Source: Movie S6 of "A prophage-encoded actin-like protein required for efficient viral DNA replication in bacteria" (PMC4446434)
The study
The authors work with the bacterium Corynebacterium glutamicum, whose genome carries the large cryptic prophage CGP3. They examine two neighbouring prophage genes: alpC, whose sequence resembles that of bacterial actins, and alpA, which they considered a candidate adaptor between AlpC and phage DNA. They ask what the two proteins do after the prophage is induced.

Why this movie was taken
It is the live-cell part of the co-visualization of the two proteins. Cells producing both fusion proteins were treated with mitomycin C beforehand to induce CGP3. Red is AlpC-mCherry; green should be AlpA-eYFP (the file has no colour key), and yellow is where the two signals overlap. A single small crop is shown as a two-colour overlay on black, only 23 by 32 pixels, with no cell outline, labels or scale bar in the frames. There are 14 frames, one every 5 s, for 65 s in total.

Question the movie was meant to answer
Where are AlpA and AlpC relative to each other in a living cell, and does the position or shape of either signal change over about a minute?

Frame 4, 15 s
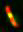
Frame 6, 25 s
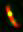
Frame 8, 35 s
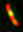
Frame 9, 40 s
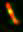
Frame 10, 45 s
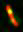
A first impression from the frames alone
The AlpA focus moves almost one way through the field from 15 to 65 s, in steps with pauses; much of its apparent wavering is AlpC moving. Seen: after 15 s the AlpA focus steps toward the nearer AlpC end by 20 s, pauses to about 30 s, moves again at 35-40 s, holds from 40 to 50 s, runs at 50-60 s and nearly stops by 65 s. By eye the total is about three to four movie pixels, roughly a third of the filament's length, with no clear backward step. The AlpC ends go out and come back. The earlier notes measured AlpA against the AlpC tips, so they read the middle of the movie as wobble. Established: a loosely tethered, randomly jostled focus should step back as often as forward. Inference: the motion looks biased, as with intermittent pushing or pulling, although a short sequence of small steps can look biased by chance and there is no cell outline to fix the frame of reference.

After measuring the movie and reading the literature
Phage adaptor spot shifts unevenly toward one pole
In the single cell filmed, a spot of the phage protein AlpA ends up nearer the cell pole along an AlpC filament, as the paper already shows; it takes no clear backward step in the image, but it takes 2 backward steps out of 10 when measured against the filament, which itself shifts, so one-way driven motion is not established.

The decisive test cannot be run: there is no fixed marker, one cell, and no film of AlpA with mutant AlpC. The direction test that could be run, against AlpC, came out weaker than the reader's claim.

After prophage induction, a spot of AlpA, the proposed adaptor for phage DNA, sits on a filament of actin-like AlpC. I fitted the spot and both filament ends in all 14 frames. In the image, 7 of 10 steps after 15 s go toward the upper end, 3 are flat and none is clearly backward. Travel is 6.7 pixels, about 30% of the filament and twice the reader's estimate. Symmetric steps would rarely give this (p about 0.01; 0.02), but the start was chosen afterwards and the authors chose the cell.

Measured against AlpC, net travel remains 5.9 to 6.9 pixels, but 2 of 10 steps are backward, at 25-35 s, and p ranges from 0.03 to 0.25 with the reference used. The reader correctly traced this wavering to the red signal: the AlpC filament moves up about 3 pixels from 25 to 40 s and returns 2 pixels at 45 s. If that is the cell or stage moving, the image is the wrong frame, and the reversals are real. If AlpC moves inside the cell, the image is the right one. Figure 7B shows the same excursion but outlines the cell only once.

The pauses are not easily explained by compression: simulated steady glides, with and without AlpC motion, did not reproduce them. A steady glide in a shifting cell predicts a backward jump at 45 s that is absent. Progress is therefore uneven in either frame, but when it pauses depends on the frame: 40-45 s is a pause in the image and a 2-pixel step against AlpC.

Other movies contain no AlpA. Wild-type AlpC filaments are themselves mobile and D301A filaments static, so AlpC motion within the cell is plausible.

The paper already reports midcell-to-pole movement in text, Figure 7B and the Movie S6 legend. It gives no track, pauses or drift control in the passages read. The nearest follow-up, PMC5539076, proposes tracking or sliding of AlpC without an AlpA track in the passages read.

Seen: uneven net displacement toward the pole in 1 of 1 cell. Inferred: guidance by AlpC (about 50%), with a chance diffusive run as main rival (about 35%). Untested: pushing, pulling and ATP use. The finding is in print; what remains is a frame-dependent description of one track.

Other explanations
(1) Diffusion along the filament with a chance run in a selected cell: about 35%. For: n = 1, 2 of 10 backward steps relative to AlpC, most AlpC-relative p values >0.05. Against: 0 of 10 clear backward steps in the field.
(2) AlpC slides or is remodelled carrying AlpA, then releases it: about 15%. For: AlpC ends and focus go together at 35-40 s, then AlpC returns alone. Against: the same frames fit a shift of the whole cell.
(3) Whole-cell or stage shift at 25-45 s alters timing and apparent reversals: about 50% for timing, <5% for net travel (not exclusive with the others). For: both ends and focus shift together at 40 s, also in Fig 7B. Against: at 45 s AlpC returns 2 px while the focus stays; a steady cell-frame glide predicts -1.4 px there.
(4) Red/green misregistration at 40 s: possible for one frame, cannot give the trend.
(5) Compression staircase: not supported for the green focus; settings of the real codec unknown.

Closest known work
Nearest: PMC4446434 (source, opened): the same movement in the same cell; only the quantified track, its pauses and its dependence on reference frame are left, and these are descriptive, n = 1. PMC5539076 (opened, passages): in vitro follow-up; proposes search-and-capture with antiparallel interaction or tracking on existing AlpC, and says AlpC likely does not treadmill and bundled filaments may slide; no in vivo AlpA track in those passages. PMC4244570 (opened, passages): phage tubulin PhuZ moves phage DNA to midcell, presumably by pushing; different filament. PMC4911067 (opened, passages): pSK41 ParM filaments with ParR-parC; no step/pause result in those passages. PMC5059902 (abstract only): MamK treadmilling moves magnetosomes.

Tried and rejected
Compression as cause of pauses: simulated twice, not supported. Steady glide in the cell frame plus whole-cell shift: does not fit 40-45 s. Background as fiducial: gain x6 shows block noise. Weak lower green hump as fiducial: registration unstable; the hump rises about 1.5 px at 35-40 s, stays to 50 s and falls by 60-65 s, opposite to the main focus at the end, but bleed-through cannot be excluded. No pixel size for the crop, so no speed in micrometres.

